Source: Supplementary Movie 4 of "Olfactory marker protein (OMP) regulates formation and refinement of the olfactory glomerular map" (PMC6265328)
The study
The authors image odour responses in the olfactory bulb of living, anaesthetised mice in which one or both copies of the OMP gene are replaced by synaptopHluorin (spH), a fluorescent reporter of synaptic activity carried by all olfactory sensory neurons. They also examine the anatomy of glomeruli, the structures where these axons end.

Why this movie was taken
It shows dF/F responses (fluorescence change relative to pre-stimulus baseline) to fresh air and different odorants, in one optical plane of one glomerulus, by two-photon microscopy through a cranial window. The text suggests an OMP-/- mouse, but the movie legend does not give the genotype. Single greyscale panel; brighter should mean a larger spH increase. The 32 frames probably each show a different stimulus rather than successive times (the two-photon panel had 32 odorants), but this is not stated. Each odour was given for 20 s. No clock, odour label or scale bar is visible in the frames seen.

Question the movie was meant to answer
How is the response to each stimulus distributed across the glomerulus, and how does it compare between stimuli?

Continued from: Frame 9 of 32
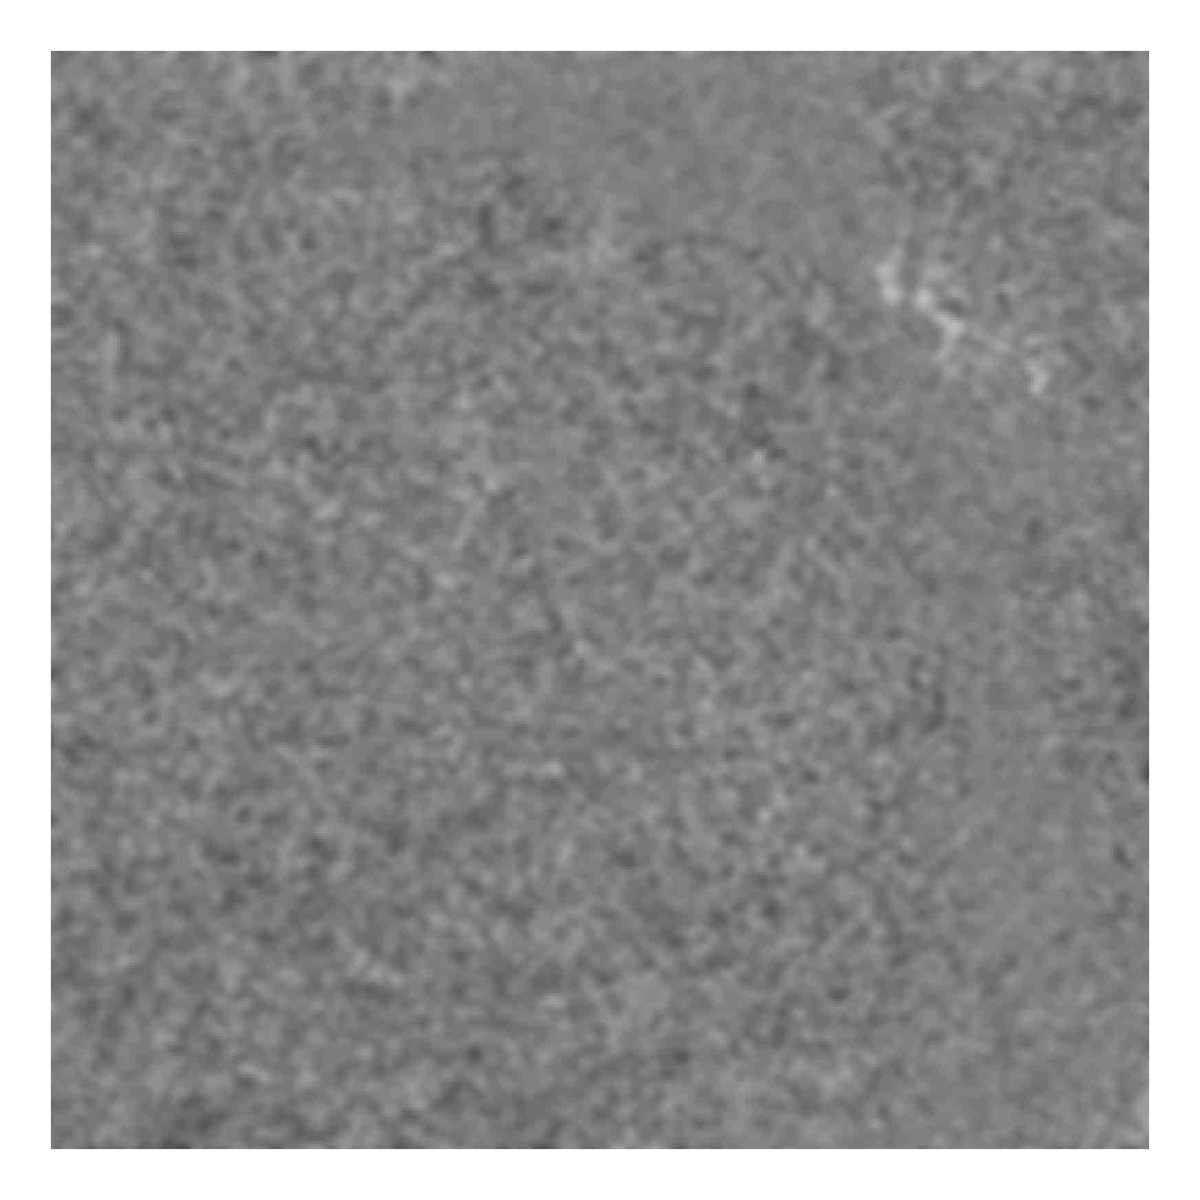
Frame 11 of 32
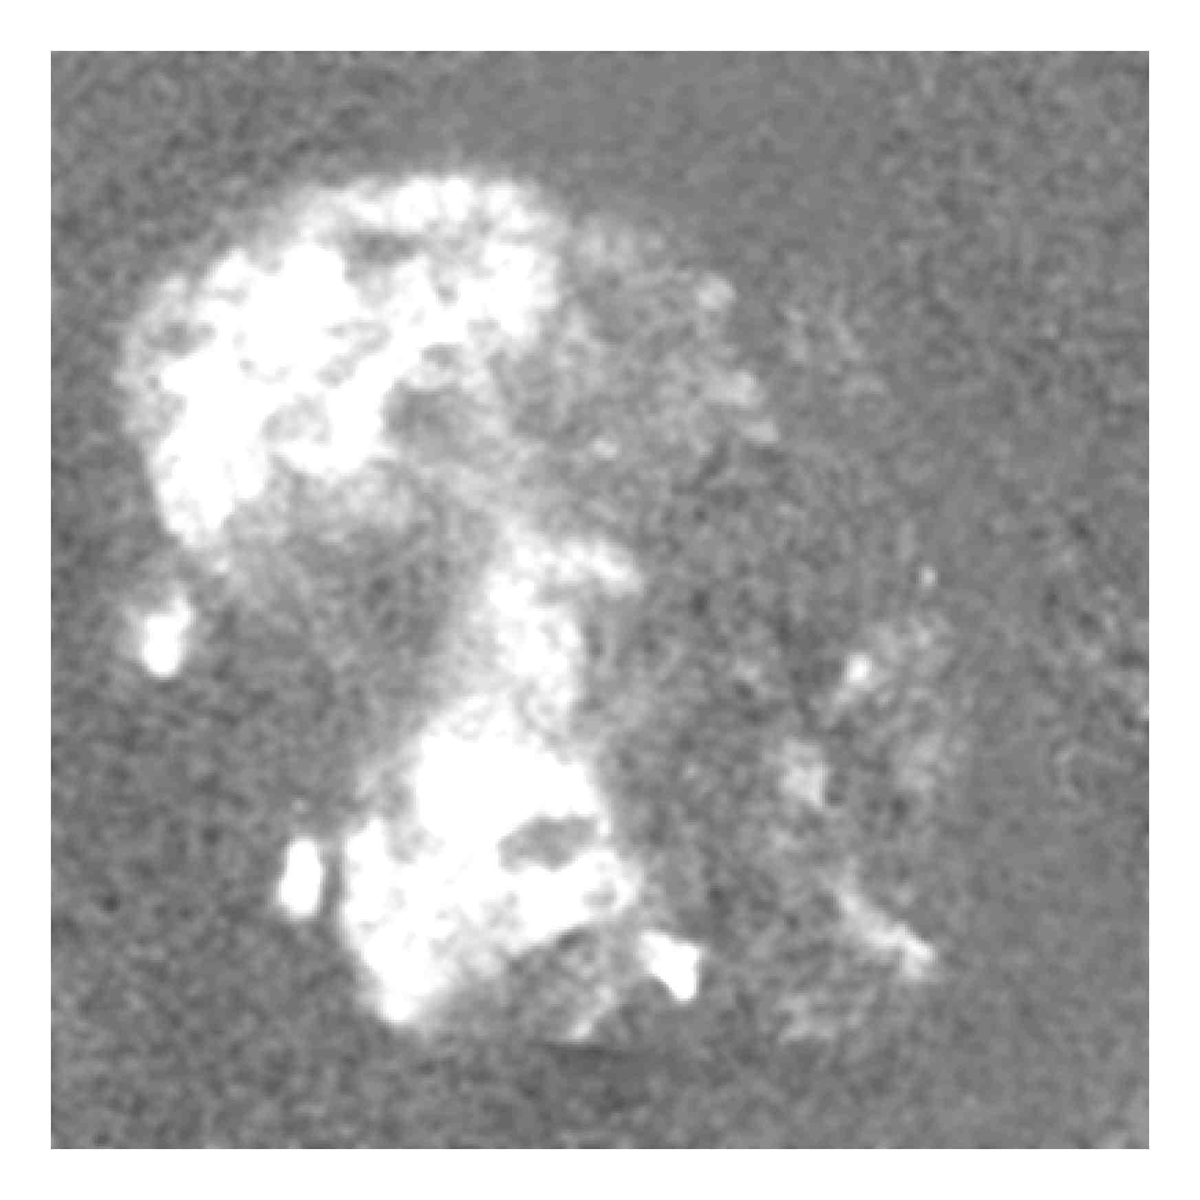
This stimulus strongly recruits the sensory axons of the shoulder and lower core, which release together through a narrow central bridge. SpH rises in much the same layout as in frame 8, but far more strongly and with sharper edges. That weakens my frame 8 guess that sparse, mixed axons made that response soft; weaker drive of the same population, probably from lower receptor affinity, fits better. The brightest areas look clipped, so their true amplitudes cannot be compared.

An intervening stimulus drove the reverse map: the elongated flank domain, the patch across the neuropil and a small area at the neighbour's edge, now all mostly quiet. Separated domains releasing together, with the same partners again, suggests two axon populations, probably carrying different receptors, interleaved within one glomerulus.

Compact islands outside the main domains, and a strand and spots within flank territory, are probably stray bundles of the shoulder–core population. The oval gap in the lower core may be a vessel, cell body or unresponsive axons.

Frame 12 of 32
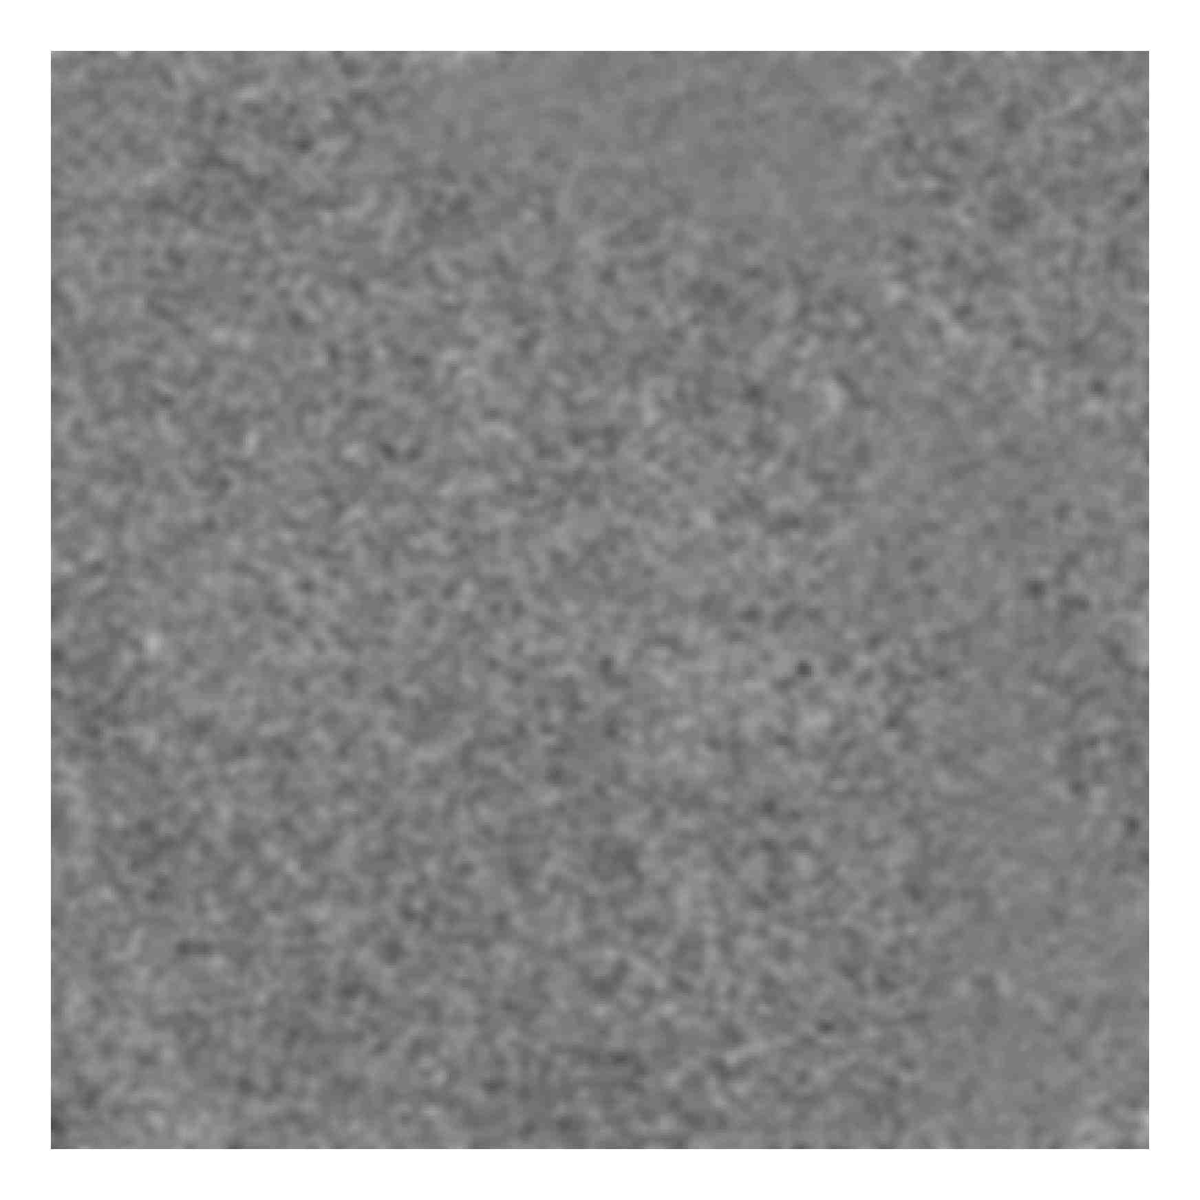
This stimulus evokes no clear release from either axon population: the shoulder and lower core that answered so strongly in frame 11 are back at baseline, and the flank domain and the neighbouring glomerulus are quiet too. Fresh air, or an odour outside the range of all these receptors, would explain it. SpH shows no dip shaped like the frame 11 domains. If the stimuli ran in this order, the terminals had retrieved and reacidified their vesicles before the new baseline was taken, but the order is unknown.

A tiny bright speck sits on the compact island outside the shoulder. It could be slight residual or spontaneous release from that stray bundle, but it barely exceeds the grain, and other quiet recordings hold specks nearly as strong.

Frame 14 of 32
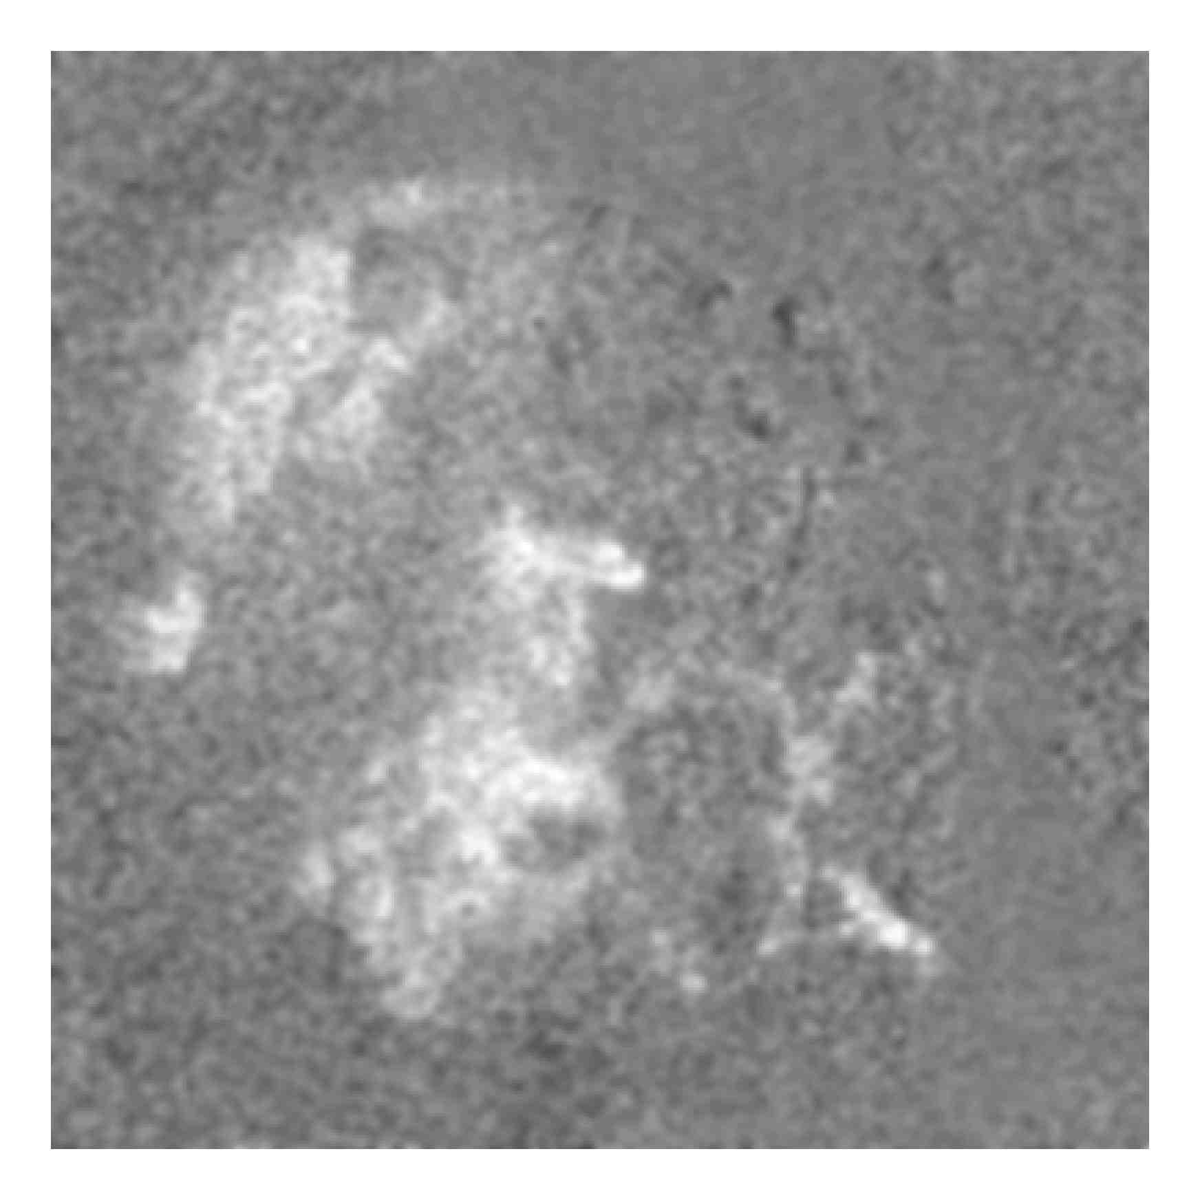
This stimulus recruits the shoulder-core axon population again, after another stimulus in this interval left the glomerulus without clear release. SpH rises together in the shoulder, centre and lower core, largely repeating the frame 8 and 11 layout, so the compartments look like a stable property of the wiring. The centre joins the lower core firmly, but its link to the shoulder is faint, perhaps because few of these axons cross this plane.

The compact island outside the shoulder and the branching strand in flank territory also release, supporting their identity as stray bundles of this population. The strand skirts a rounded quiet pocket, probably filled by axons with another preference. The oval gap in the lower core persists, favouring a fixed structure or consistently unresponsive axons.

The island covers the faint speck of frame 12, making weak release there slightly more plausible. Narrow dark specks on the flank probably reflect movement rather than suppressed release.

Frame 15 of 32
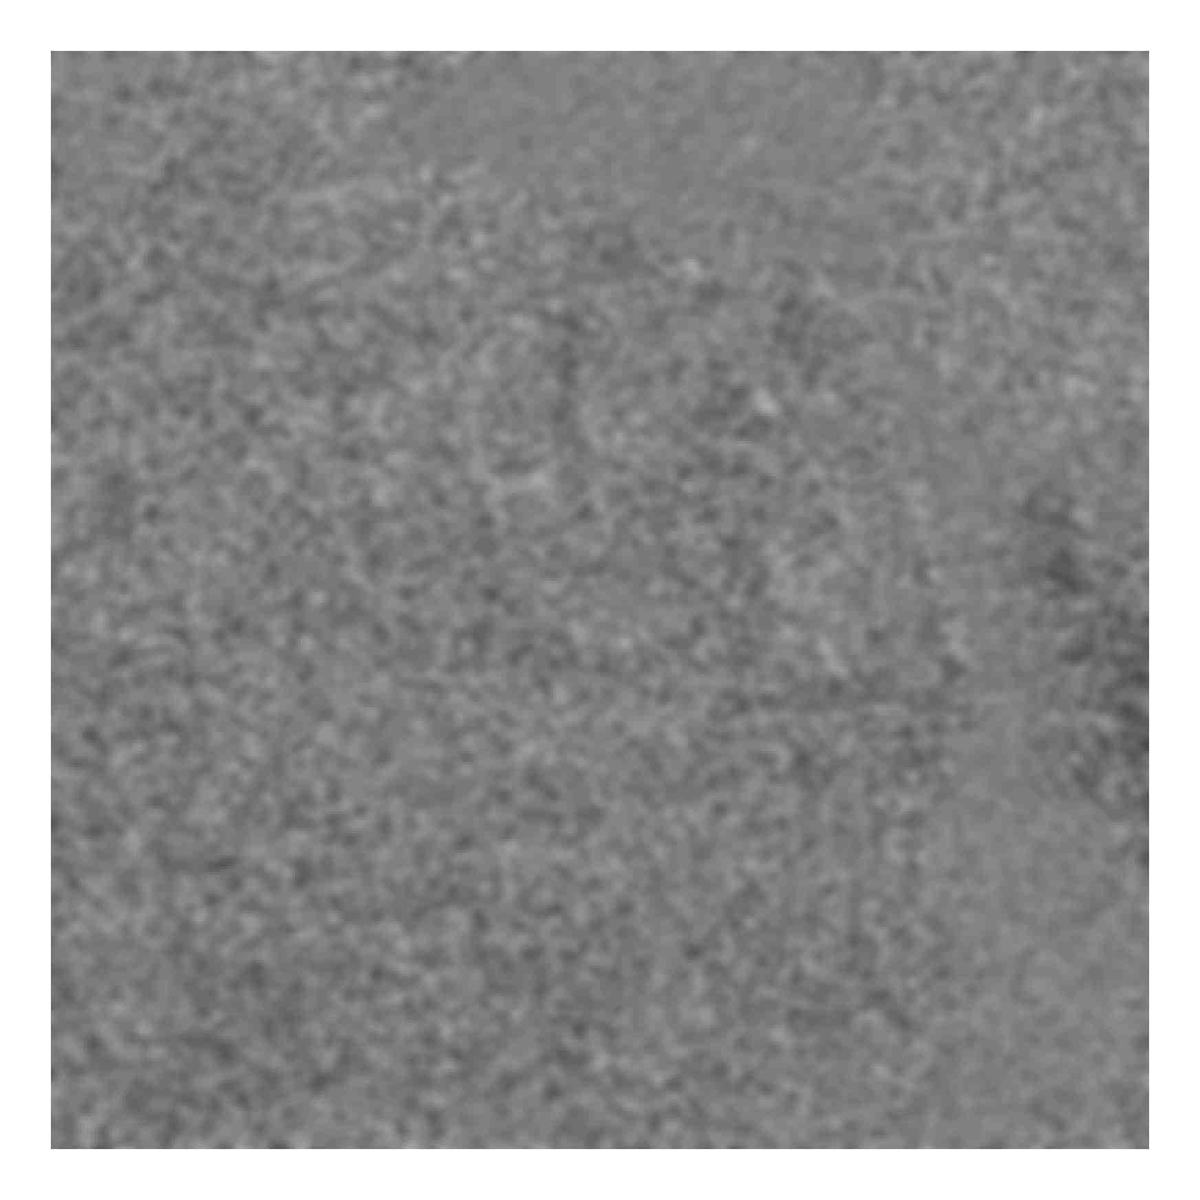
This stimulus evokes no clear release from either axon population. SpH is flat across the shoulder, centre and lower core that answered in frame 14, and the stray island and branching strand fall silent with them. That shared silence fits the idea that the stray bundles belong to the same population, although fresh air, or an odour outside all these receptors' ranges, would silence everything anyway. No dip traces the frame 14 domains, so nothing here points to unfinished vesicle recovery in those terminals.

The exception is in the neuropil beyond the border zone, probably the neighbouring glomerulus, where SpH dips slightly below baseline in a diffuse patch. Its breadth makes it a better candidate for a real decrease than the narrow specks on the flank. Those axons might be releasing less spontaneously, or still reacidifying vesicles after a response before this baseline was taken. They were not clearly active in frame 14, and the stimulus order is unknown, so a local focus shift remains equally possible.

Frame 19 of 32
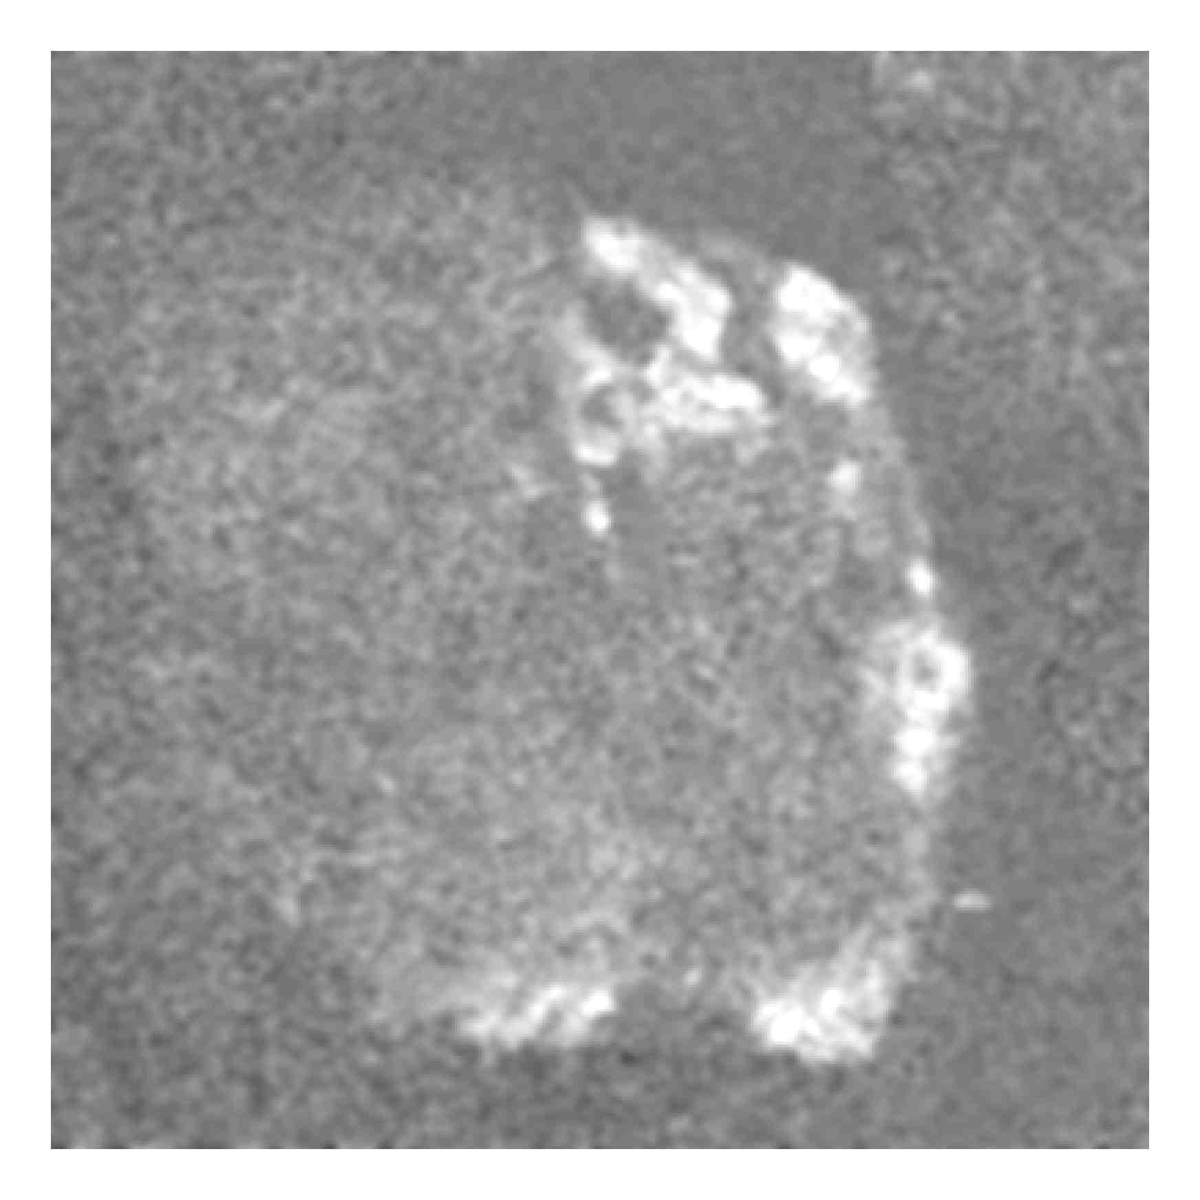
This stimulus drives strong transmitter release from axons along the glomerulus rim: the perforated rim cluster of frame 3, a compact bundle beside it, and patches down the margin and at the base. The layout closely repeats frame 3. The rest of the glomerulus shows a weak, diffuse lift of similar height in the core, in the shoulder of the shoulder-core population and in the flank. At about a quarter of the core's frame 11 response, and without sharp domains, it looks more like sparse release or out-of-focus signal than recruitment of those populations. My two-population account therefore looks too simple: a third, rim-preferring population, probably with another receptor, fits better, and some rim bundles I called strays may belong to it.

Two earlier stimuli in this interval recruited the flank domain and the patch across the neuropil together, one clearly and one weakly, keeping the same partners at different strengths. The rim stayed at baseline for both, whereas the rim patches now wrap around flank territory that shares only the diffuse lift. Another stimulus drove mainly the small patch on the neighbour's edge.

Rounded quiet pockets in the rim cluster are probably cell bodies, dendrites or axons with other preferences.

